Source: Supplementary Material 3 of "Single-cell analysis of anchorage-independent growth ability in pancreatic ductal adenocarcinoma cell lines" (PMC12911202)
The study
The authors place single cells from eight human pancreatic ductal adenocarcinoma (PDAC) lines, five epithelial-type and three mesenchymal-type, in low-attachment microwells and follow each cell by time-lapse imaging to compare how the lines behave without attachment.

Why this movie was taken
It appears to be an example recording of one PDAC line; neither the caption nor the frames say which line. The view is a single greyscale panel, with no fluorescent marker described. It shows an array of microwells (Sievewell, each 50 µm in diameter and depth) coated with MPC polymer so that cells do not attach. Wells share the medium, but their walls separate the cells; many wells are empty. Images were taken with a 10x objective every 15 min; the printed clock runs from 0h00m to 61h00m. No scale bar is shown. In the study, a cell was excluded from analysis if it left its well or if another cell entered.

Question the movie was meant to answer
What happens to each single cell in its well over about 60 h without attachment, and does the number of cells in the well change?

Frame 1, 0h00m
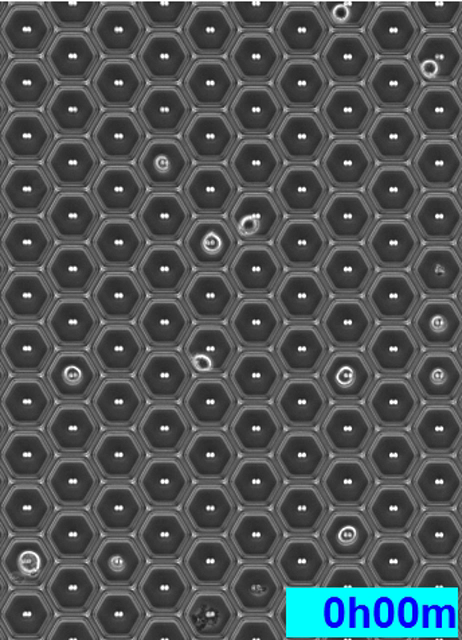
These pancreatic cancer cells have been deprived of a surface to grip, and the experiment asks whether each can survive and divide anyway. Normally, epithelial cells attach to matrix through integrins, whose signalling through FAK and Src, together with cell spreading, supports survival and entry into the cell cycle. Without it, normal epithelial cells typically stop cycling or die by anoikis. Carcinoma cells often bypass this requirement, and in PDAC oncogenic KRAS, mutated in most tumours, can supply part of the missing signal. The MPC coating denies adhesion, while the well walls keep cells from substituting cell–cell contacts for matrix, so a rise in cell number within a well should mean division, provided no cell has crossed over.

At 0h00m about a dozen wells hold what looks like one cell each. The cells are rounded and mostly refractile, as expected when cortical tension is not opposed by adhesion; none is spread. They already differ in size and brightness, perhaps reflecting cell-cycle stage, health or focal height. A few wells contain only dull, irregular material, probably dead cells or fragments. The paired bright dots also occur in empty wells, so they are not nuclei. Rounding alone cannot yet distinguish viable, mitotic and dying cells.

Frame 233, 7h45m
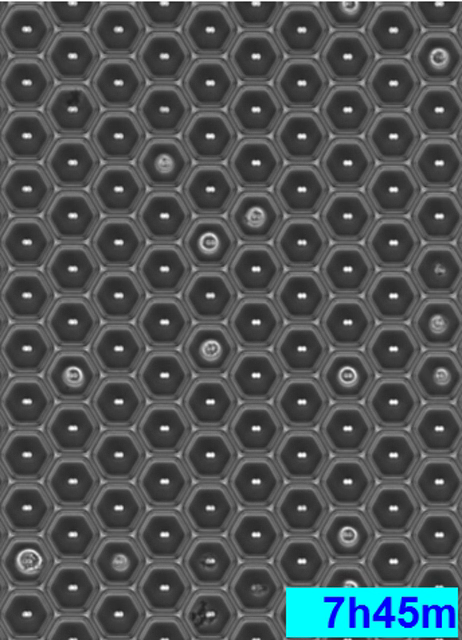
None of the clearly visible cells has divided in these first hours; each occupied well still holds one rounded body. With adhesion blocked, the cells stay unspread, but at least some keep an active cortex: one central cell carries a small pointed bulge at 3h45m that has gone by 4h15m, shows another at 4h45m and is smooth by 5h00m, and the large lower-left cell bulges between about 4h00m and 5h45m. These are probably blebs, where pressure pushes the membrane out before actomyosin rebuilds beneath it and pulls it back. Retraction and a smooth outline afterwards argue against terminal apoptotic blebbing in the central cell.

Cells that began against the well walls have moved to the middle, one within half an hour, another by 1h45m, while the upper-right cell leaves its wall early but hangs beside the centre until it drops in at 7h30m. This is probably passive settling rather than migration, as they never spread or elongate. Two of them lose their bright refractile look as they settle, so the early brightness differences partly reflect focal height. Other cells have become dimmer and grainier, which could mean declining health or focus. Eight hours without division is unremarkable, since carcinoma cell cycles commonly last about a day or longer.

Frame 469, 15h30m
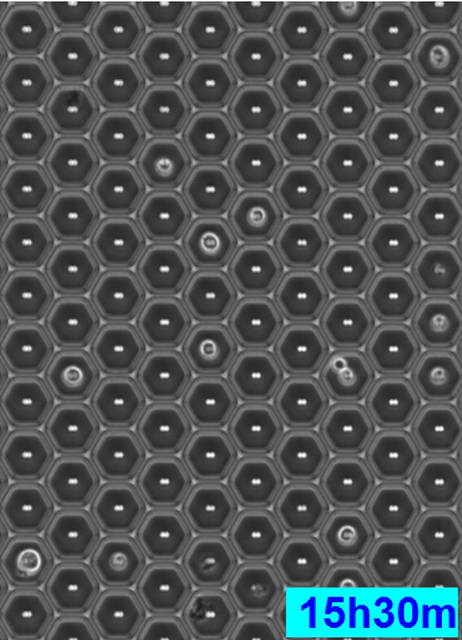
One detached cell has now completed a visible division, showing that furrowing can proceed here without a surface to pull against. The cell on the right side of the central area is still one round body at 9h30m, is lobed at 9h45m, and is two smaller bodies in contact by 10h00m. Their reduced size, and the absence of any missing neighbour, favour division over entry. The pair turns repeatedly in the well yet stays together, probably through a midbody remnant or new cadherin contacts, so each daughter now has a neighbour its mother lacked.

The cell near the upper right corner divides at almost the same time but does not stay divided. It is one round body at 9h45m and two rounded lobes from 10h00m to about 10h45m; by 11h00m the lobes have merged into one elongated body, which is a compact oval by 12h45m. This is probably failed cytokinesis, with the furrow regressing to leave a binucleate cell, although daughters overlapping in depth are not excluded. In normal cells integrin signalling is needed to finish abscission, and detached cells can lose their constriction and become binucleate after re-attachment (PMC3741384), so loss of adhesion could contribute here.

A first division is not full proof of anchorage-independent growth: this cell may have passed the G1 adhesion checkpoint before seeding. Division of the daughters would be stronger evidence. The other clearly visible cells remain single and rounded.

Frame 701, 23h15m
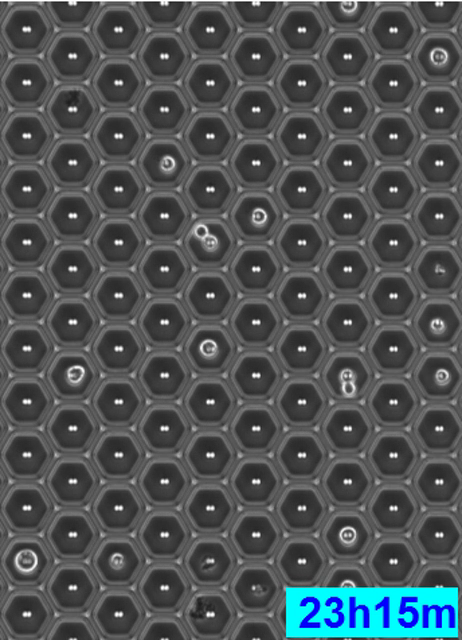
A second pair has now formed without attachment, so the first division was not a one-off. The central cell is one round body at 19h15m, elongates at 19h30m and is two smaller bodies in contact by 19h45m. Anaphase and furrow ingression, driven by the actomyosin ring, probably fall within this half hour. Its daughters, like the earlier pair, shift around each other without separating. The first pair still has two members about 13 h after appearing, so no daughter has yet completed a cycle begun in suspension.

The cell left of centre loses its round outline at 21h45m, is lobed at 22h00m and is a single notched body at 23h15m; this could be division with overlapping daughters, failed cytokinesis or blebbing. The large cell near the lower left loses its uneven edge by 18h00m and stays single.

With sharper focus at 23h15m, several dim, grainy cells show crisp, round outlines, so their earlier look was largely focus, not decline. The upper-right cell now has one round rim at least as wide as before it furrowed. Two stacked daughters should each look about a fifth narrower, so furrow regression into a single, probably binucleate cell is the likelier reading.

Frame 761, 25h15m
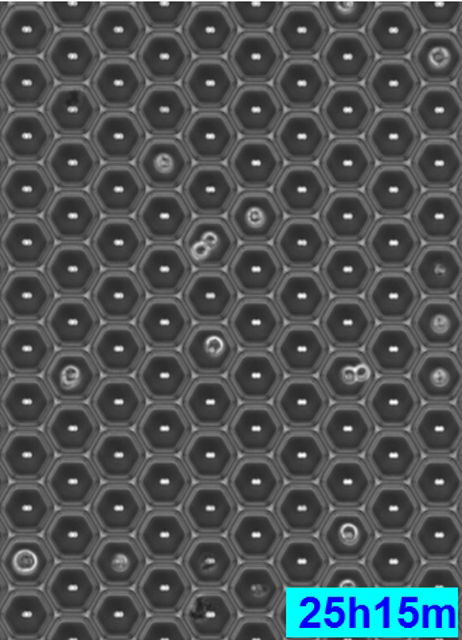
No cell has clearly added to its number in these two hours. The two daughter pairs still contain two cells each, the older about 15 h after it appeared, so neither of its daughters has completed a full cycle in suspension.

The sisters remain coupled while free to turn as a unit. The central pair swings through roughly a right angle between 23h15m and 24h30m, then largely holds that orientation; the other pair swings round by 23h45m, rocks, and has its outer sister on the opposite side at 25h15m. Staying in contact through these turns suggests a real link, either cadherin contacts or an intercellular bridge not yet cut. Without traction on the coating, the sisters also cannot crawl apart. Fluid motion or cortical activity could drive the turning.

The cell left of centre loses its notch and looks like one rounded body by 24h30m, then has an uneven, lobed edge again at 25h15m. This reversibility favours blebbing or another cortical shape change over completed division, although softer focus limits that reading.

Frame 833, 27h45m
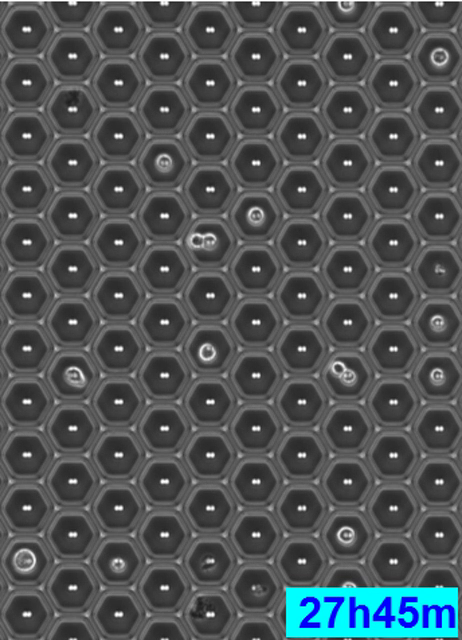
No well gains a cell in these two and a half hours. The older pair has now existed for about 17.5 h and the central pair for about 8 h, both without a second division. That delay still fits an ordinary carcinoma cell cycle, so it does not yet show arrest.

The sisters' bond withstands quick reorientation. The older pair swings by tens of degrees between 25h45m and 26h00m, and again between 26h30m and 26h45m, yet the two cells stay in contact. The central pair also rocks again. These back-and-forth turns suggest passive tumbling of a coupled, unanchored doublet, perhaps with cortical activity contributing.

The cell left of centre keeps remodelling its outline: drawn out at 25h45m, rounder by 26h30m, then oval with a broad side lobe at 27h45m. Because blebs typically last only minutes, successive frames probably catch different ones, indicating sustained actomyosin contractility. Early death or an attempted division remains possible, but no separate daughter is visible.

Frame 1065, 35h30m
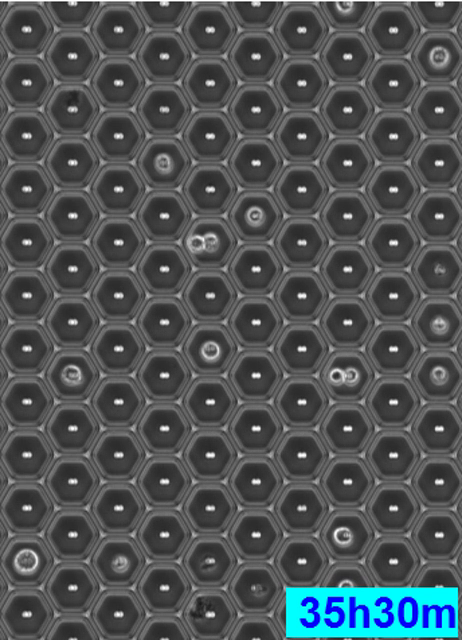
Proliferation has paused across the array: no well clearly gains a cell in nearly eight hours. The older sisters are now about 25 h past their appearance and the central pair about 16 h, with two cells each. For the older pair, a full cycle is becoming overdue for a fast line but not for a slow one, so a long G1 or adhesion-dependent arrest is possible, not shown. The undivided singles have now spent over 35 h in suspension; many keep crisp, round outlines when focus is sharp, giving no clear sign of death. Heterogeneous cycle delay is a plausible explanation.

Both pairs keep tumbling without separating, yet the sisters stay round and meet over a narrow neck instead of flattening together. Cortical tension probably outweighs cell–cell adhesion, so the bond may be a small cadherin contact or a lingering midbody tether rather than a compacted, spheroid-like junction. By about 32h15m the central sisters' rims have become beaded while the older sisters stay smooth, so this is probably small-scale cortical activity rather than focus.

The cell left of centre stays restless throughout, drawn out or lobed in many frames until about 34h15m and rounder by 34h45m. A dozen hours of reversible bulges with no second body further weaken the case for division.

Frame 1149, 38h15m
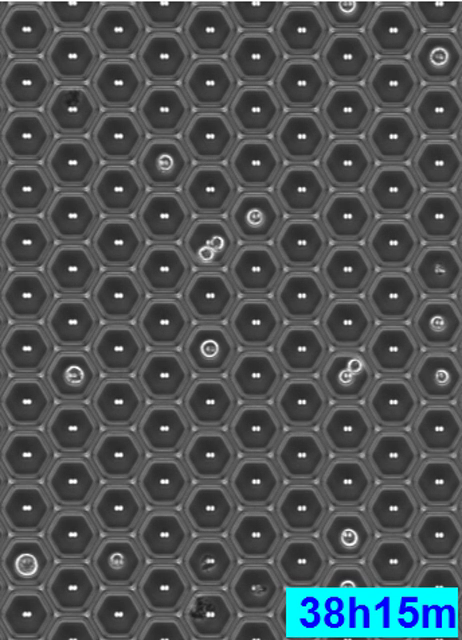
The cells remain viable-looking but non-proliferating: no well gains a cell, and both sister pairs still number two, about 28 h and 18.5 h after they appeared. Sharper focus at 38h15m shows daughters still distinctly smaller than several undivided singles. The older sisters have hardly widened since they appeared and the central sisters only by about a tenth. Such slow growth would fit a prolonged G1, when cells normally build mass before S phase, though focus limits the comparison.

The sisters' bond outlasts more reorientation. The central pair swings steeply between 36h15m and 36h45m, then rocks; between 38h00m and 38h15m the older pair's outer sister goes from one side of its partner to the other. The doublet may have flipped, shifted across the well or pivoted at a flexible junction; a 15-minute gap cannot separate these.

The cell left of centre, still uneven at 35h30m, is a single, mostly round body at 38h15m, although its rim stays finely uneven. Loss of the large lobes further favours reversible cortical activity over division or progressive apoptosis.

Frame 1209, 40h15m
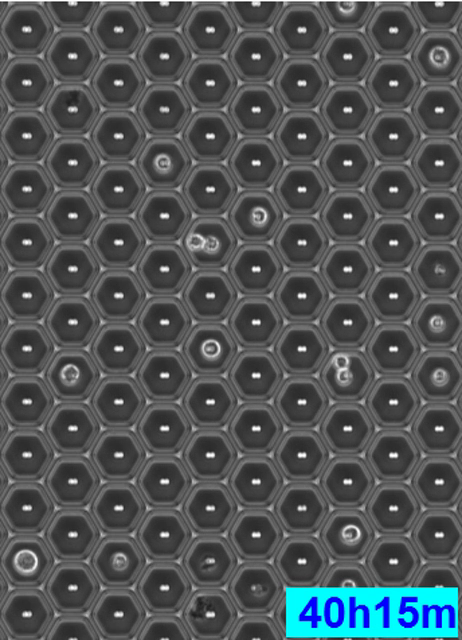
No cell divides in these two hours, and none visibly dies: every clearly visible single remains one rounded body, and each sister pair still has two. The older daughters are now about 30 h past their appearance and the central pair about 20.5 h, so the delay in the older pair is becoming more suggestive of a prolonged or adhesion-limited cycle, but a slow line would look the same. The central sisters' grainy look at 39h15m is only partly focus: their rims are beaded at 39h30m, then smoother at 40h00m, as a continually active cortex would show.

The doublets turn independently. The central pair swings by about 45° between 38h15m and 38h45m, then lies nearly level, close to one side of its well. The older pair turns the opposite way, slowly, passing upright by 40h15m. Opposite senses and different pacing argue against one shared swirl of medium, leaving local fluid motion, contact with the wall or cortical activity within each pair.

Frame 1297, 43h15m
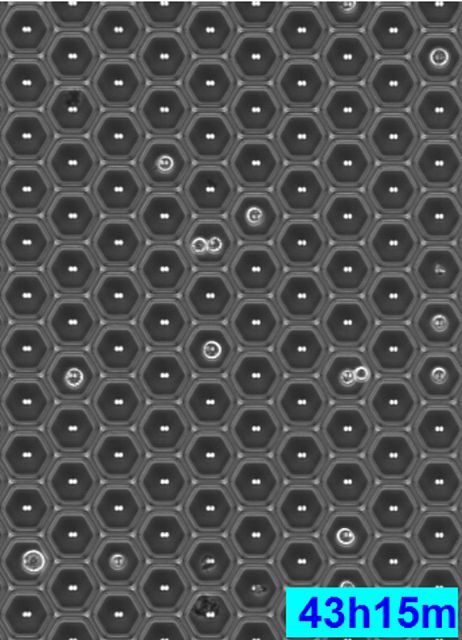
The cells stay in their non-dividing state: every clearly visible single remains one body, and both doublets still hold two sisters, about 33 h and 23.5 h after they appeared. The older daughters' delay therefore lengthens without a sign of mitosis, while generally crisp, round outlines at 43h15m give no clear sign of death. A prolonged G1 or adhesion-limited arrest remains plausible, but a slow cycle is not excluded.

The cells also show how little holds them in place. At 41h45m the two neighbouring singles at the right edge and the small dim single near the lower left all sit off-centre, in different directions, and all are back near the middle by 42h00m. A shift shared by separate wells but not by most others, and reversed within 15 minutes without elongation, fits passive displacement and resettling better than crawling. Both right-edge cells look crisp while displaced, so their usual dimness reflects height in the well. The older doublet rocks until 42h30m, lies level by 43h00m, and at 43h15m its outer sister is on the opposite side, while the central pair only tilts and levels. Both doublets stay joined, so their link again outlasts the movement.

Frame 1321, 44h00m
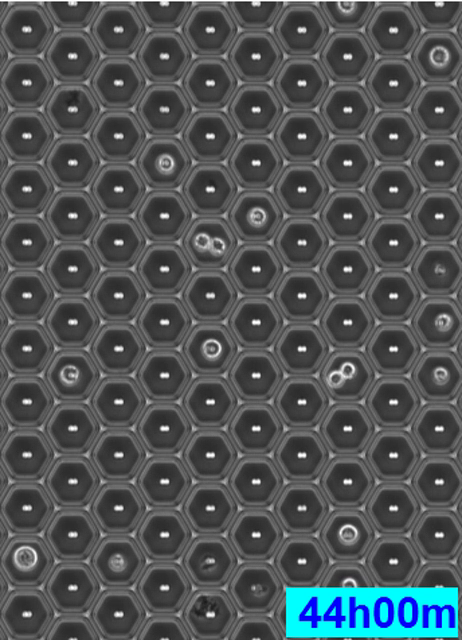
The cells stay viable-looking but undivided: no well gains a cell in these 45 minutes, and the sister pairs, now about 34 h and 24 h past their appearance, still number two each. This adds little to the case for arrest over a slow cycle.

The older doublet is again the most mobile. Its outer sister lies on the opposite side of the inner one by 43h30m, the axis steepens at 43h45m, then relaxes by 44h00m. Because the first change fits inside one 15-minute interval, either a half-turn or a shift of about one cell width could explain it. Clear of the well's central bright dots at 44h00m, both sisters show similar smooth, round outlines, so the inner sister's grainy look was not evidence of decline.

The central doublet tilts only modestly. Several singles, including the large lower-left cell, drift off-centre in different directions without elongating, again more like passive displacement than crawling.

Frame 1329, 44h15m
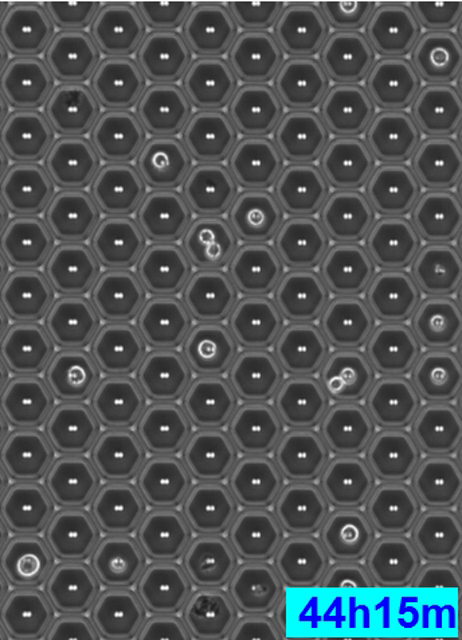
The detached cells survive without dividing over these 15 minutes. No well gains a cell, and both sister pairs still number two, so the question of arrest versus a slow cycle is unchanged.

The doublets now swap roles. The central pair turns by roughly 50°, from nearly level to steep, while the older pair keeps its tilt and slides by less than one cell diameter. In both, the sisters stay in contact. The older pair's move is translation with little rotation, so some of its earlier apparent flips could also have included sliding.

Several singles shift within their wells in different directions, including the cell left of centre, the central single and the large lower-left cell. None elongates, which again fits passive displacement on a non-adhesive coating better than crawling. With sharper focus, most outlines are crisp and round. The cell left of centre still has an uneven edge on one side, partly over the well's bright dots, so renewed blebbing is possible but not established.

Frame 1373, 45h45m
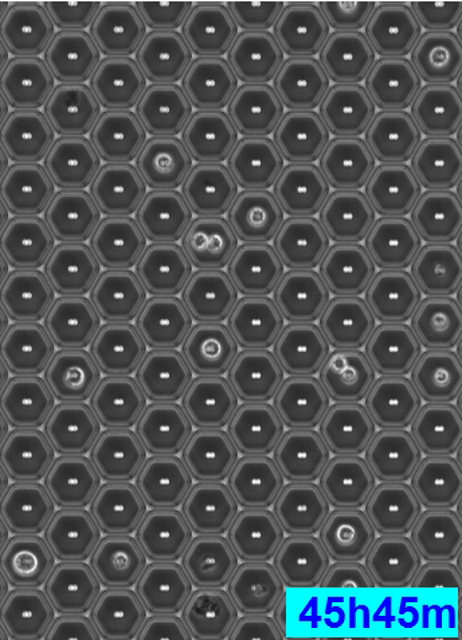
The cells remain alive-looking but undivided: no well gains a cell over these 90 minutes, and the sister pairs still hold two each, about 35.5 h and 26 h after they appeared. That lengthens the older daughters' delay but still cannot separate arrest from a slow cycle.

The older doublet now shows a turn in steps. Its outer sister lies below its partner at 44h45m, beside it at 45h00m and above and to the side by 45h15m, steepening slightly by 45h30m. The inner sister stays near the middle of the well throughout, so the pair pivots about one cell, and a continuous swing like this could explain some earlier apparent flips. The well floor may be lowest there, or the inner cell may stick weakly; either is a guess.

The central doublet instead rocks, levelling by 44h45m, tilting at 45h15m and levelling again by 45h45m. This reversal favours passive tumbling over sustained, cell-driven rotation. Both pairs stay joined.

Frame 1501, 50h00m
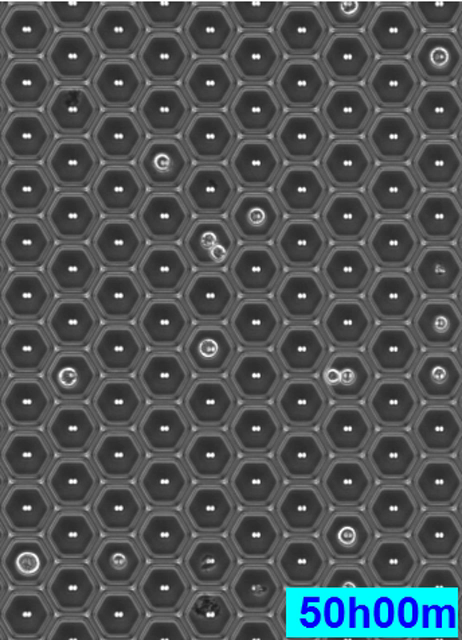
The detached cells are surviving far better than they are proliferating. After 50 h, no well has gained a cell since the second lasting division, and no clearly visible single has broken up. The older sisters, now about 40 h past their appearance, have outlasted the doubling time of many attached PDAC lines, making a prolonged or adhesion-limited G1 more plausible. A slow line remains possible, and the central sisters, at about 30 h, are less informative.

The older pair keeps its inner sister near the middle of the well while the outer one rises almost upright by 47h45m and drops level by 48h30m, supporting the pivot seen earlier. The central pair tilts one way, levels by 48h30m, then tilts steeply the other way by 50h00m. Both still meet at a narrow neck. Attached cells usually finish abscission within hours, but detached fibroblasts can stay bi-lobed for 25 h because abscission needs integrin signals; with active Ras they do appear to cut the bridge, yet often stay in contact because they cannot crawl apart (PMC6702736). The long bond therefore fits stalled abscission or finished sisters held by cell–cell contact, and shape alone cannot separate them.

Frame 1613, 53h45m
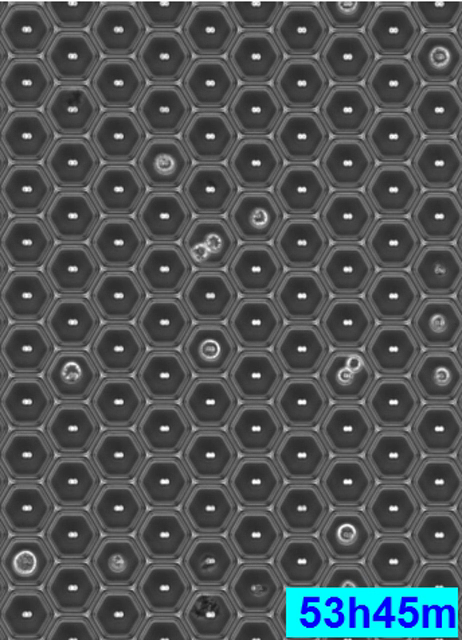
The detached cells still persist without proliferating: no well gains a cell and no clearly visible single breaks up. The older sisters are now about 43.5 h past their appearance and the central pair about 34 h, so a long G1 or adhesion-limited arrest grows more plausible in both, though a slow line still cannot be excluded.

The older doublet turns by reversals rather than steadily. Its outer sister rises at 50h15m, falls back level by 50h45m, stands above its partner by 51h15m and tips to the far side by 52h30m; the pair is then upright at 52h45m, level at 53h15m and steep again at 53h45m. At 52h30m and 53h00m the inner sister has left the middle of the well, which weakens the earlier idea that it sticks there as a fixed pivot. The central doublet swings to the opposite tilt by 51h15m and slides within its well. Both bonds hold.

The central sisters look beaded through most of these hours, while the older sisters stay smooth in the same sharp frames, so focus is not the cause. Blebbing is likely and early stress possible, but decline is not established.

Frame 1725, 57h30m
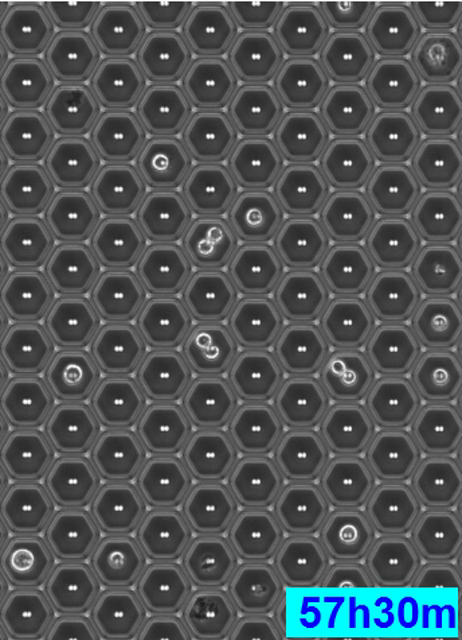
A third and a fourth cell divide and another apparently dies, so fates diverge late in suspension. In the well cut by the top edge, the visible part is one broad rounded body at 53h45m, becomes lopsided at 54h00m and is two smaller touching bodies by 54h15m. The single below the central pair follows: it is one smooth, round body until 56h30m, two lobed halves at 56h45m, and two smaller bodies in contact by 57h30m. This second cell had widened by roughly a tenth to a fifth since the first hours, while the large lower-left cell kept its size, so it probably grew through G1 and S phase in suspension, though release from a long G2 delay is possible. After more than 54 h unattached, neither cell is likely to have been simply coasting through a cycle committed before seeding. The earlier pause was therefore not permanent arrest for every single.

The upper-right cell, whose lobes re-merged after furrowing on the first day, is crisp at 55h15m, but by 55h30m has lost its refractile rim. It then becomes a broad, ragged, grainy mass with material around it while its neighbours stay sharp. This suggests membrane rupture, either primary lysis or secondary necrosis after apoptosis; late anoikis or a failed division are possible causes.

Both older doublets remain joined and undivided, about 47.5 h and 38 h after appearing. The central sisters' rims are still beaded at 57h30m, so stress is not ruled out.

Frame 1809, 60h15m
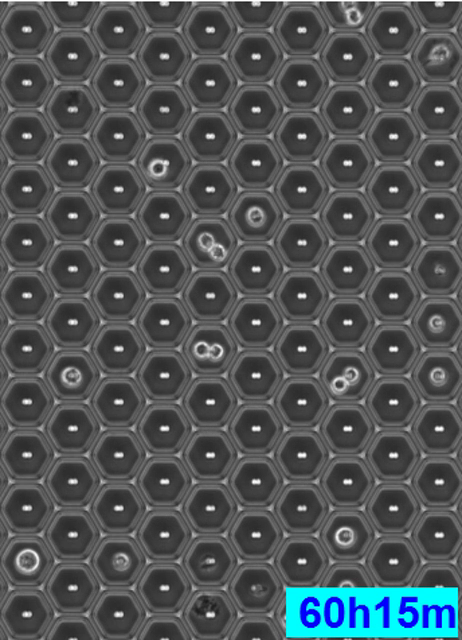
No further cell clearly divides in these hours, so the late divisions remain two. The pair in the well cut by the top edge, now about 6 h old, moves in and out of view: only one sister shows from 56h45m to 58h15m, a second appears at the edge at 58h30m, and both lie in contact from 59h15m to 60h15m. They therefore stay joined, like every other pair here.

The newest sisters remain two cells in contact, about 3.5 h after appearing. They turn nearly level by 57h45m and then rock, so their bond already behaves like that of the older pairs. The two oldest pairs, about 50 h and 40.5 h old, still have not redivided; both reach the opposite tilt by 60h15m without separating. No daughter has therefore shown a second round, leaving sustained anchorage-independent growth undemonstrated.

The ruptured upper-right cell shrinks from a broad, grainy mass to a smaller ragged remnant that shifts in its well and never regains a smooth outline, supporting death.

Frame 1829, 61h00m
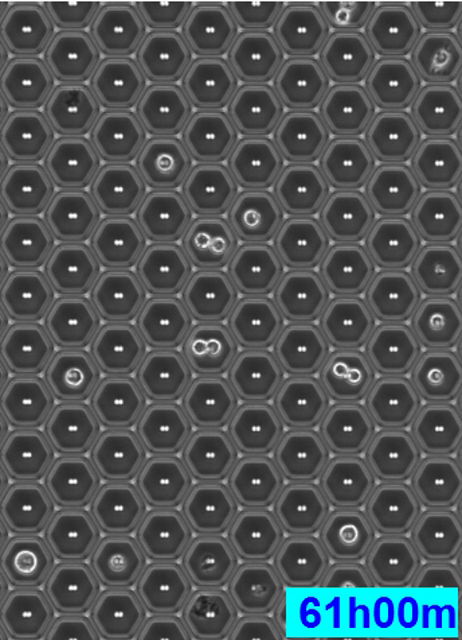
The recording ends with the detached cells mostly surviving but proliferating only to a limited extent. No well clearly gains a cell in these last 45 minutes. Over 61 h, four clearly visible singles became lasting pairs, one cell furrowed, re-merged and later apparently died, and the other eight stayed single and rounded. The oldest daughters, nearly 51 h and 41 h past their appearance, never redivided, so at least one division is possible without attachment, but sustained growth is not shown. Adhesion-limited arrest or a slow cycle could explain this, and the two youngest pairs, about 7 h and 4 h old, are too young to tell.

The oldest doublet swings by very roughly a right angle between 60h30m and 60h45m, yet its sisters stay joined. The central sisters still have beaded, uneven outlines at 60h30m and 61h00m, while the newest pair is smoother in the same frames. Focus alone therefore explains this poorly; blebbing or early stress is possible. The ruptured cell stays ragged.

